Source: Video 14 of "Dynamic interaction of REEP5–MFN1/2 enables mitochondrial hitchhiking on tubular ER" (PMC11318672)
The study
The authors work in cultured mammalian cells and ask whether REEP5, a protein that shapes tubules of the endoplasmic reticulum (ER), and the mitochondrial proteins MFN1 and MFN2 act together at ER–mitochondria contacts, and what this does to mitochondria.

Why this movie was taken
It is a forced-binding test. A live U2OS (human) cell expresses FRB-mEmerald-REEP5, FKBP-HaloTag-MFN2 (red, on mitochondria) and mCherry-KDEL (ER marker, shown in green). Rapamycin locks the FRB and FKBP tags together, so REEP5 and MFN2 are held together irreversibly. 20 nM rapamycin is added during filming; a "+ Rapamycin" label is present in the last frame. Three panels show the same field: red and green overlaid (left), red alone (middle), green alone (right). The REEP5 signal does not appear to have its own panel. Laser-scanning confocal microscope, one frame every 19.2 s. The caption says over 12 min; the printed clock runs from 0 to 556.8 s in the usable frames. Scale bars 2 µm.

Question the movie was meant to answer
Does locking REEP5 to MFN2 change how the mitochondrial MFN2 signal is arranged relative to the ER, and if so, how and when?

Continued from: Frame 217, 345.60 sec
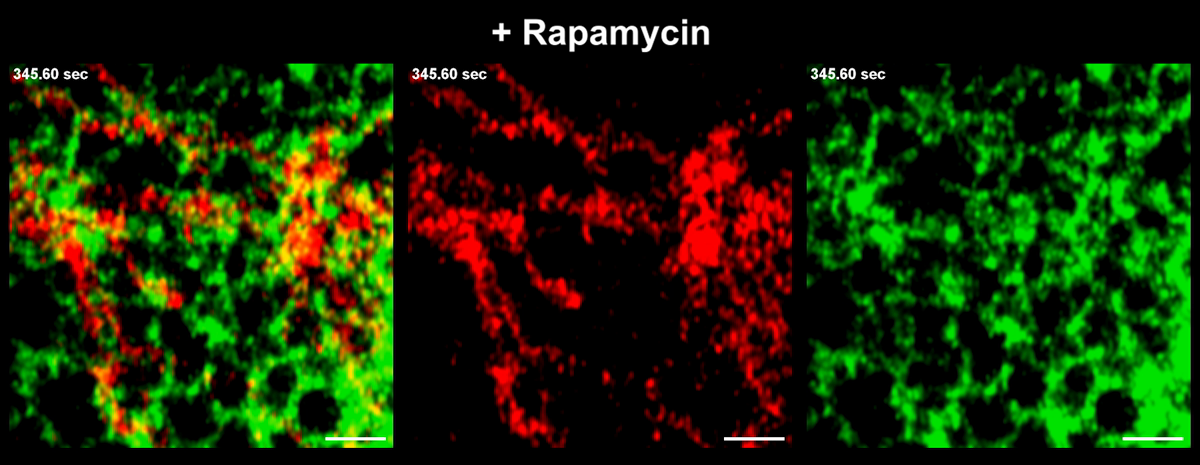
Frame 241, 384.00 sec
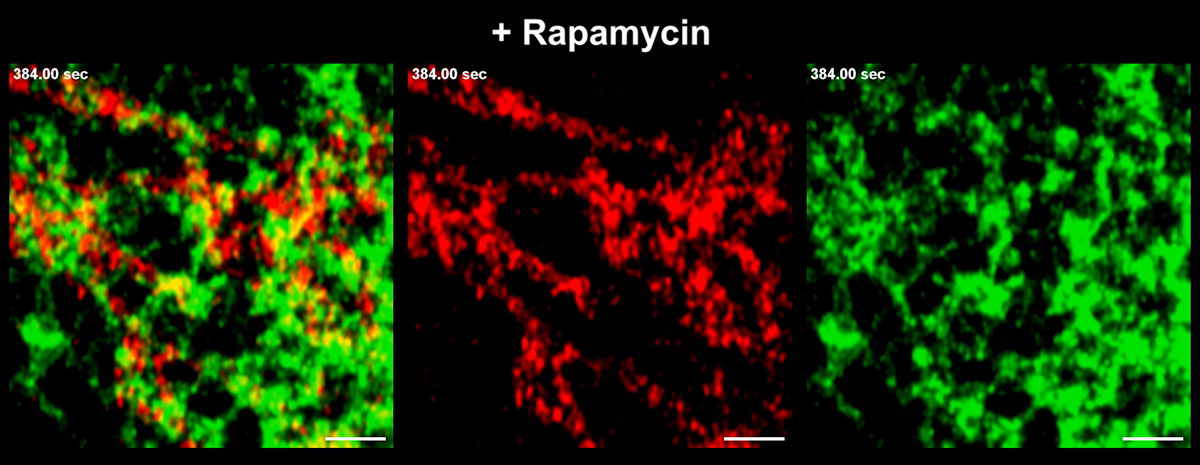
Up to about 346 s into rapamycin, MFN2 is spreading into broader, beaded fields instead of condensing further. The mass at the right junction stays a column at 365 s, then loosens by 384 s into a mesh interleaved with thick KDEL-marked ER. That reversal weakens the case for lock-driven gathering of mitochondria there.

The hooked arm's contact does not hold: by 365 s the nearby ER patch has no clear MFN2 on it, although an arm tip overlaps ER there again at 384 s. This suits repeated contact, or a tip moving through focus.

The lower branch, the mitochondrion hanging from the left junction, moves another 1.2 µm or so toward the dense ER and ends wider and more granular, bringing MFN2 into ER that had little before. The upper limb keeps a tubular outline. The dense ER roughly doubles, from 10 to 23 µm², so mitochondria and ER are converging on the same side of the field. REEP5–MFN2 bridges may contribute, but a general inward crowding of organelles, overlapping tubules or a focus change could look similar. Much of the ER low in the field still lacks MFN2.

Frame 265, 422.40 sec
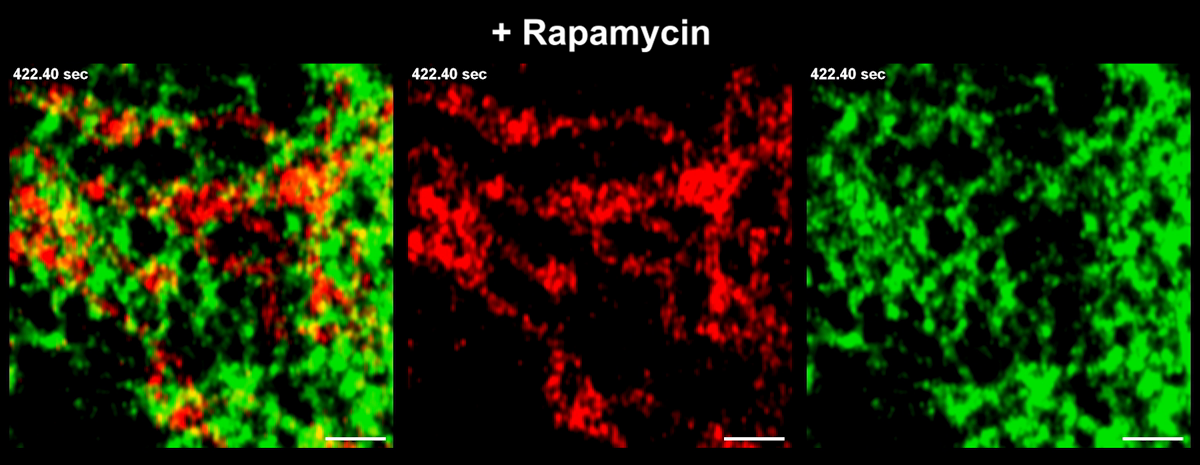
Up to about 403 s into rapamycin, MFN2-bearing mitochondria gather again into denser strands and clusters, without giving up the ground they had spread over: MFN2 still covers about a third of the field. By 403 s MFN2 forms a compact mass of about 3.4 µm² beside the dense ER, almost all of it over ER. At 422 s the mass persists but contains less KDEL signal, while the scattered beads below it have become a narrower column along the dense ER's edge. The lower branch continues toward the dense ER and condenses, ending in a cluster that overlaps ER.

The ER has meanwhile withdrawn from the centre of the field or left focus: its thick central patch becomes a fine mesh by 422 s, opening a gap. MFN2 strands still cross that gap, so these mitochondria are not all carried along with the ER. Locking may be restricted to some contacts, probably where clusters and ER overlap repeatedly, such as the left junction and hooked arm's tip. Mitochondrial sliding and crossing could still produce the clusters, and large ER areas still lack MFN2.

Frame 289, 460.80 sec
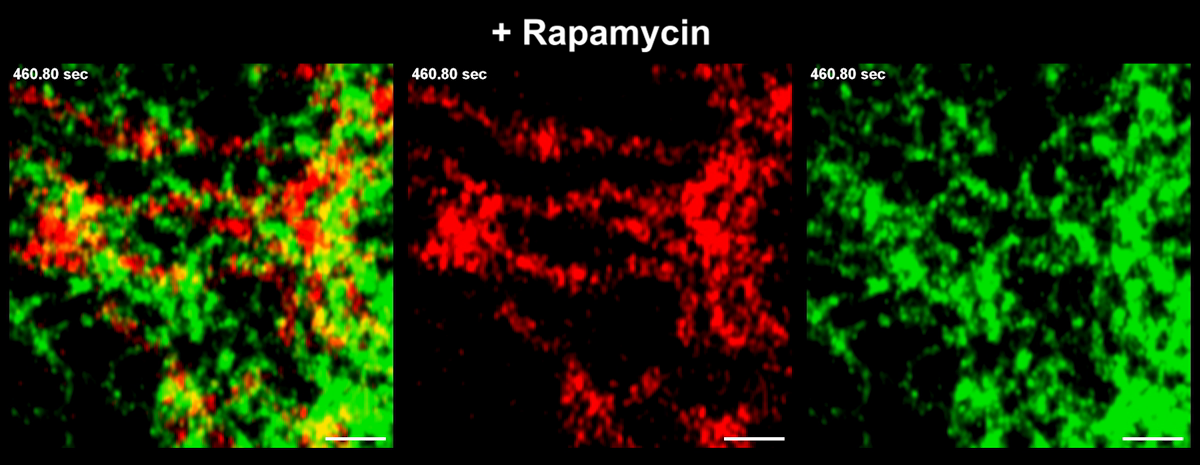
Up to about 442 s into rapamycin, MFN2-bearing mitochondria are concentrating where the ER is thickest. The compact mass beside the dense ER opens by 441 s into a continuous column that overlaps KDEL strongly, then widens by 461 s into a broad, beaded field interleaved with ER. MFN2 now occupies about 60% of the densest ER, against about 45% at 403–422 s. The overlap as a whole is still no further above chance than before rapamycin, so co-crowding explains it as well as bridges do.

Low in the field, the MFN2 cluster on ER is the end of the lower branch. It was present already, and it moves a little further toward the dense ER, now about 4 µm from where that mitochondrion hung at 250 s. MFN2 has reached this once-empty ER by travelling with a whole mitochondrion; a smaller arc also lies on the dense ER further along.

Three mitochondrial strands still span toward the dense ER, the lowest closing into an arc again, so tubules persist and move. ER signal recovers partly in the central gap, so its withdrawal looks transient.

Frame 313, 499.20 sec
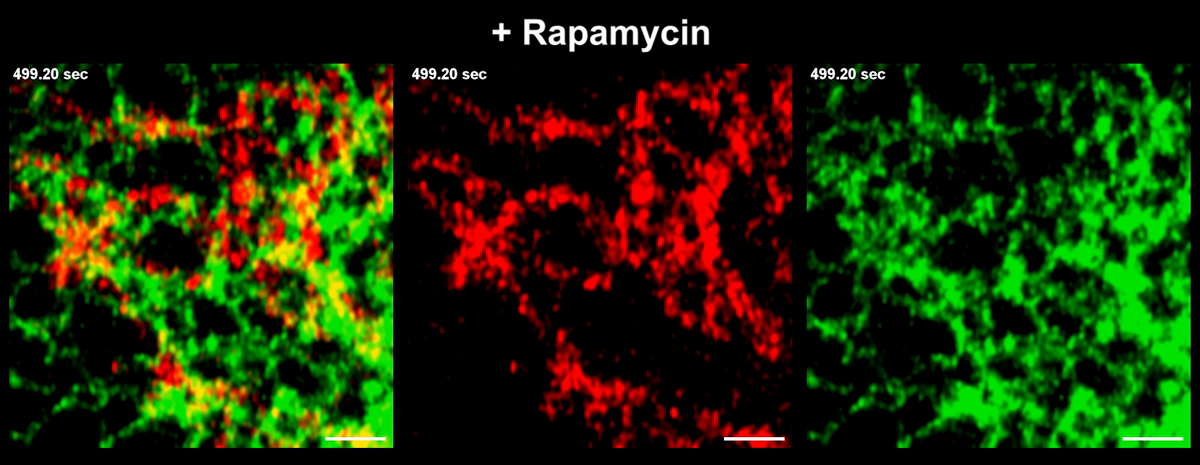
Up to about 480 s into rapamycin, MFN2 is taking on a more net-like layout, but the net is made by mitochondria looping and crossing as much as by following ER. The three strands spanning toward the dense ER give way by 480 s to a ring beside the left junction, which opens along its lower side by 499 s as branching MFN2 strands fill the area between ring and dense ER. KDEL-marked ER borders the same gap. REEP5–MFN2 bridges could be making mitochondria conform to ER, yet MFN2 lies on ER only slightly more than chance placement would give, no more than before rapamycin.

Beside the dense ER, MFN2 narrows into an oblique column that keeps overlapping ER as both change shape, and the left junction overlaps throughout. Low in the field, the cluster fades to faint beads at 480 s, almost all still over ER, and returns in the same place as an ER-associated band at 499 s; a brief focus change would explain this, and so would part of the mitochondrion leaving and returning. The ER becomes a more even mesh, and peripheral tubules still lack MFN2.

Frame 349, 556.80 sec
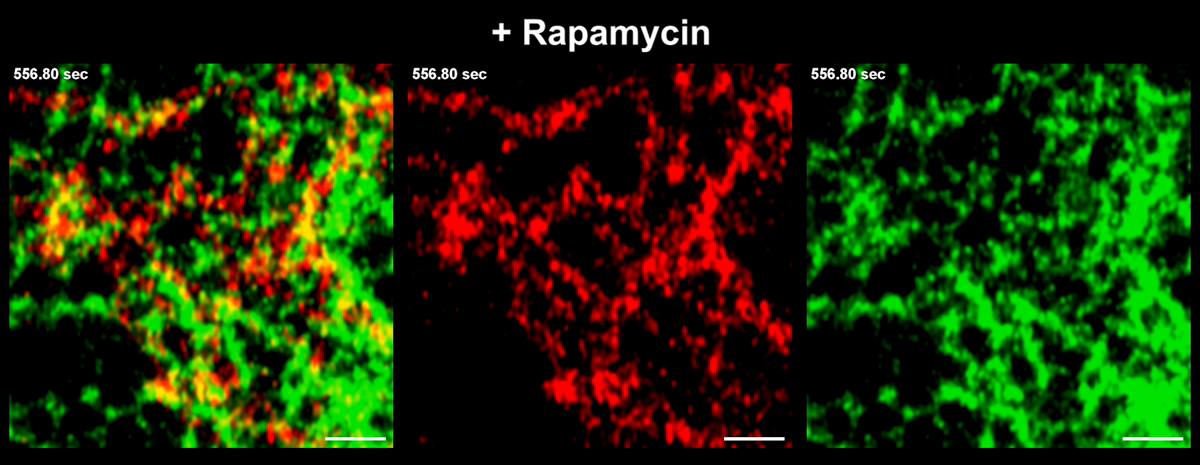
Up to about 538 s into rapamycin, MFN2 ends in its most net-like layout yet, a real departure from the long beaded mitochondria at baseline. The change is not steady: at 518 s MFN2 runs again in well-defined strands from the left junction toward the dense ER, then gathers by 538 s into a compact mass overlapping that ER. By 557 s the mass has thinned to a branched column. MFN2 meanwhile fills the area between the left junction, the column and the lower cluster, rising from about a quarter of it at 518 s to 36% at 538 s and 44% at 557 s; it covered under a tenth at baseline.

The lower cluster stays on ER throughout. REEP5–MFN2 bridges could be drawing MFN2-bearing mitochondria into an ER-like arrangement, but the match to ER is not closer: the share of MFN2 over ER exceeds chance placement by about 10 percentage points, much as before rapamycin. Filling by more mitochondria, overlapping or rising into focus would look the same. Many MFN2 strands lie beside rather than on ER, and ER tubules at the lower left still lack MFN2, so any redistribution is incomplete.

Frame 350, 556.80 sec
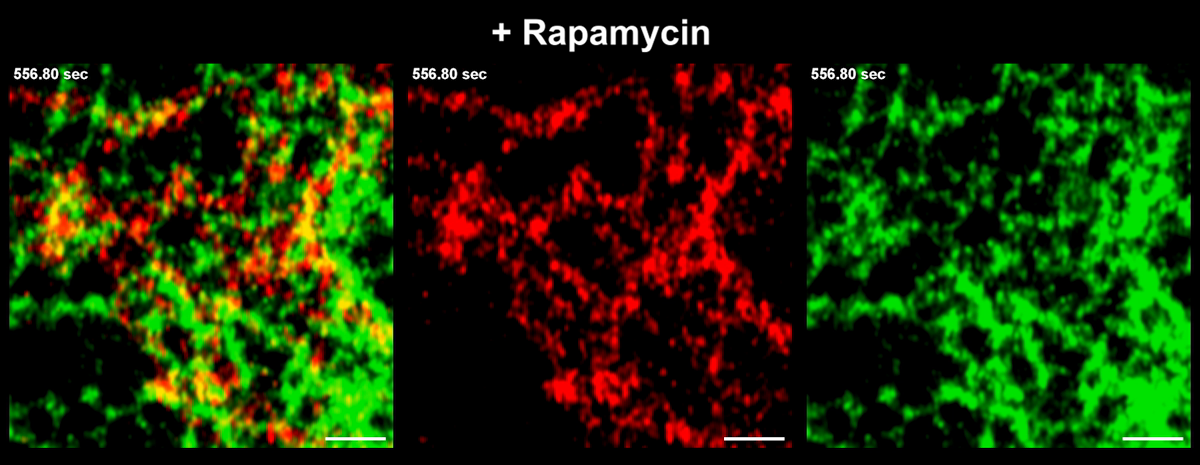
The cell has not advanced in time: the clock still reads 556.80 sec, and MFN2-marked mitochondria and KDEL-marked ER repeat bead for bead. The full MFN2 net therefore remains a single time point old, and its stillness is no sign that REEP5–MFN2 bridges have fixed it.

The held view does show how uneven the end state is. Fine MFN2 strands link the left junction, the column beside the dense ER and the lower cluster, which is really two neighbouring clumps, while the upper limb keeps its simpler, beaded tubular outline. Locking that acts where ER and mitochondria are most intermingled would probably give such a patchwork, but so would mitochondria gliding and overlapping. MFN2 coverage began rising well before the net appeared, which suits a gradual process, whether locking or crowding. With only two time points before the label and no unlocked cell followed in this film, the two cannot be told apart.

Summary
In this U2OS cell, MFN2 marks outer mitochondrial membranes and KDEL marks the ER lumen. Rapamycin should bridge FKBP-MFN2 to unseen FRB-REEP5 wherever the membranes meet. Before the label (0–19 s), mitochondria form long, beaded, branching tubules, and the ER redraws its mesh around them, giving shifting overlap.

From 38 s, with rapamycin marked, mitochondria keep bending and sliding. A limb arches by 58 s and flattens by 77 s; a small loop closes by 115 s, then repeatedly opens and re-forms. From about 134 s MFN2 covers steadily more of the field: 23% at baseline, 31% by 230 s, 36% at the end. From about 250 s one long mitochondrion sweeps some 4 µm toward the dense ER, reaching it by 461 s, while the dense ER grows from about 5 to over 20 µm². Dense MFN2 at the right junction builds up by 326–346 s and loosens by 384 s. MFN2 forms a ring at 480 s, strands at 518 s, and fine, branching beads among thick ER strands at 557 s. Both organelles are still moving at the end.

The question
Partly. MFN2 shifts from a few extended tubules (0, 19 s) to a patchy, net-like layout (557 s) that occupies an area once nearly free of it. The change builds gradually, from about 134 s in coverage and mostly after 345 s in the centre of the field, and it fluctuates. At least part of the redistribution is a whole mitochondrion moving, rather than MFN2 spreading along ER. The movie does not show a tighter match to the ER: MFN2 lies over ER 12–16 percentage points more than chance placement before rapamycin and about 10 at the end. Locking to REEP5 may contribute, but the movie cannot prove it. REEP5 binding is not displayed, only two time points precede the label, no unlocked control is shown, and crowding or focus change could imitate the net. In another film of this study, a U2OS cell without induced REEP5 kept its MFN2 coverage constant for almost 10 min, but one with REEP5 changed its coverage by about a fifth without rapamycin.

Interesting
1. Mitochondria and dense ER converge on the same side of the field from about 250 s. Bridges could couple them, or both could be crowding toward the cell interior. Confident about the convergence, not its cause. Film whole cells with a nuclear marker and z-stacks, with rapamycin, vehicle, and a binding-dead FRB.

2. Mitochondria stay as mobile from one time point to the next after minutes of rapamycin as before it, so bridges may be sparse or may travel with both membranes. Moderately confident about mobility only. Track both organelles across rapamycin doses and with microtubules depolymerised.

3. The final MFN2 strands are no more fragmented than the baseline: 85% of the signal area joins into one piece, against 61%. This could be fusion or mere overlap. In another film of this study, repeatedly bleaching a small box of matrix marker dims long tubules well beyond the box in a rapamycin-treated cell, with total signal falling by more than half, but not in a vehicle-treated one. That fits a more connected network after locking, from one cell each. Low to moderate confidence. Bleach or photoactivate matrix in the same cell before and after rapamycin, and repeat with fusion-dead MFN2.

